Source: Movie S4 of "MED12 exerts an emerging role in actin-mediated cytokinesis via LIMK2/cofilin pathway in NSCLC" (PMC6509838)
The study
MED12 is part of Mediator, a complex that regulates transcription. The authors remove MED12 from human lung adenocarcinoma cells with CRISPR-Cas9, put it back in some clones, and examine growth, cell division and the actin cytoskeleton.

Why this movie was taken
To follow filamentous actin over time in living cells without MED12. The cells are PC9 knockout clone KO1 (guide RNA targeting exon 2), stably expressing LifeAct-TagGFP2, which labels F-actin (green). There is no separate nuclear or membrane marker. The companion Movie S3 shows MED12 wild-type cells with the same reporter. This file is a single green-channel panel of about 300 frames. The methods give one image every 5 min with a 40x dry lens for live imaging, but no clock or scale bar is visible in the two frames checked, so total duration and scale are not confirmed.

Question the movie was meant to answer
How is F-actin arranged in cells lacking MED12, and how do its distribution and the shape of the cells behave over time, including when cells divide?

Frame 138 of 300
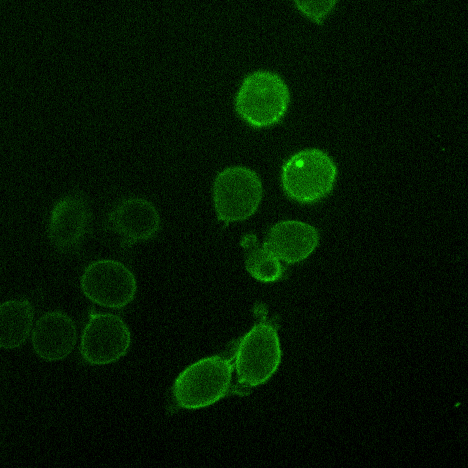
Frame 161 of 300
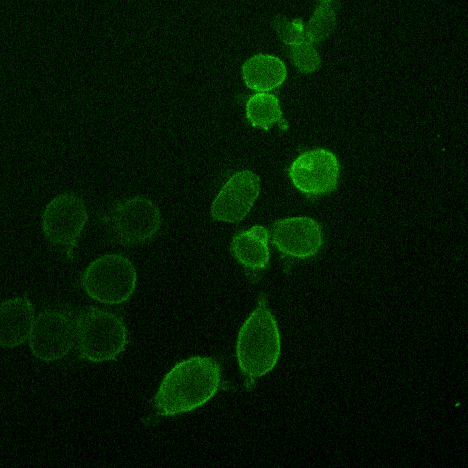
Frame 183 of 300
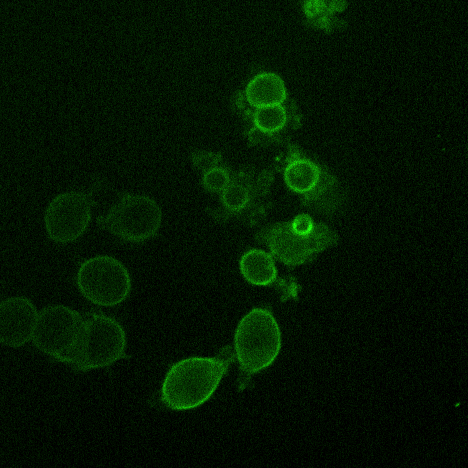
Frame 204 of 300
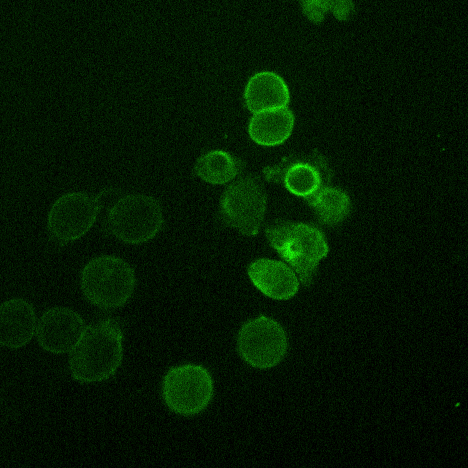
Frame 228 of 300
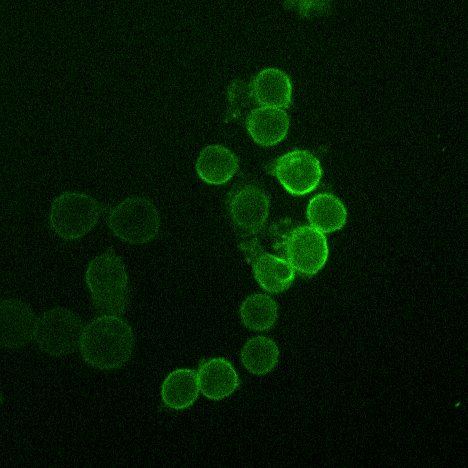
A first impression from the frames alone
Two full-sized linked cells coalesce, and the product rounds up with its volume apparently conserved. Frames: a thin strand links the pair repeatedly from about 129-137. The two round bodies touch at 246-248. By 257 a single oval outline has replaced them, with no cortex across the middle. By 282-286 it is a large, diffuse circle, and it has not cleaved by 300. By eye its diameter is about 1.25 times that of either partner, close to the cube root of 2 expected if two equal spheres pooled their volume. The partners were each about as large as cells that were about to divide, so they had not just been born. Inference: sisters kept an open cytoplasmic bridge for more than 100 frames, and the bridge may have widened as cortical tension rose before mitosis. This would be a late route to a binucleate or tetraploid cell. Fusion of unrelated cells, or engulfment of one by the other, is less likely but still open.

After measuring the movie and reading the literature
Two linked sister cells merge back into one
One pair of cancer cells lacking MED12, apparently sisters that never fully separated, merged into one large cell about 20 hours into the movie, and the paper already shows this same pair as its example of failed cell division.

Cells normally finish dividing by cutting the thin bridge between the two daughters. If the cut fails, the daughters may slip back into one cell with two nuclei. The first reader saw two full-sized cells in this MED12-knockout movie become one and proposed that linked sisters had kept an open bridge.

Three needed tests are missing. No nuclear, membrane or exchange marker exists; the division that made the pair precedes frame 1; and my test for a continuous strand failed its control, joining partners in 118 of 118 frames but also non-partners in 96 of 140 gaps. So the merger is seen, while sisterhood, an open bridge and two nuclei are inferred.

The merger itself is clear, for one pair. At least eight other apparent sister pairs did not visibly merge, though most were followed for a shorter time. A bright wall lies between the two cells until frame 248, then fades as the neck widens from about 22 to 54 pixels by 253. The new cell first holds 95% of the partners' summed area and 96% of their signal, so neither has simply left the plane. Later these fall to 73% and 65% as it rounds. Its estimated volume is 0.89-0.97 of the pair's, against 1.13-1.31 for an ordinary division measured the same way, so conserved volume is compatible but unproven.

Bridge regression is still the best reading. The pair starts side by side with bright actin between them. In knockout Movie S2 a cell divides and its daughters rejoin with two nuclei. The one sister pair followed in wild-type Movie S3 divided separately. Tension before mitosis is a poor trigger: mitosis-like rounding comes 31-35 frames after the merger.

None of this is new. Fig. 6c shows this very pair at 0m, 12h30m, 20h30m and 21h30m, and its legend says the cell 'eventually rejoined to one cell again'. Fig. 4 shows the same fate and tests fusion with two colours; Fig. 3 counts multinucleated cells. Late bridge regression is also known after loss of cofilin-1, which belongs to the pathway the authors propose.

What remains is the speed of opening and the later rounding of one cell. That rounding resembles a neighbour before division, but also the paper's Fig. 4c cell, which rounded and then broke up. It is only a lead.

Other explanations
1. New fusion of two fully separated cells, sisters or neighbours (about 15%). For: a bright wall between them until 248, an intermittent strand, and a bridge test that was not specific. Against: no yellow cells in the paper's red/green co-culture, although this cannot see sister fusion or fusion within one colour.
2. One cell sliding over or engulfing the other (about 3%). For: single plane; area and signal later fall to 0.73 and 0.65. Against: smooth neck widening, no inner ring, 0.95-0.96 of summed area and signal just after merging. Overlapping wild-type cells in S3 keep two outlines.
3. Focus or display artefact (about 2%). Against: neighbours stay sharp, no repeats or jumps.
4. The final round disc: mitosis, rounding before death, or a taller cell sectioned differently. One neighbour's similar rim loss favours mitosis; the movie ends too soon.

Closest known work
PMC6509838 (source, passages and Figs 3, 4, 6 opened): same pair and same interpretation. Nothing is left as new in the event; only the opening speed and later rounding of one cell are extra.
PMC10908825 (passages opened): nearest other paper. Cofilin-1 depletion in HeLa gives about 22% binucleate, about 40% of those by late bridge regression, often later than 250 min. Same outcome and related pathway; differs in gene, cell line and delay (about 20 h here).
PMC6702736 (passages opened): detached fibroblasts enter a new cycle with unsevered bridges and some regress after re-adhesion. Same long persistence; different cause.
PMC8699595 (review, passages opened): furrow regression and tetraploidy as a general class.

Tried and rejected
First segmentation with a corner background failed, replaced by local thresholds. Rim tracking of the bottom pair returned no data, leaving one neighbour as rim control. A check values before frame 248 were axis errors and were replaced by a fixed axis. The bridge-path test failed its control, 96 of 140 non-partner gaps positive. Tight volume conservation rejected as unproven. Premitotic tension as trigger rejected on timing. Two searches for rejoining at mitotic entry gave no match in titles or openings, weak evidence of absence.

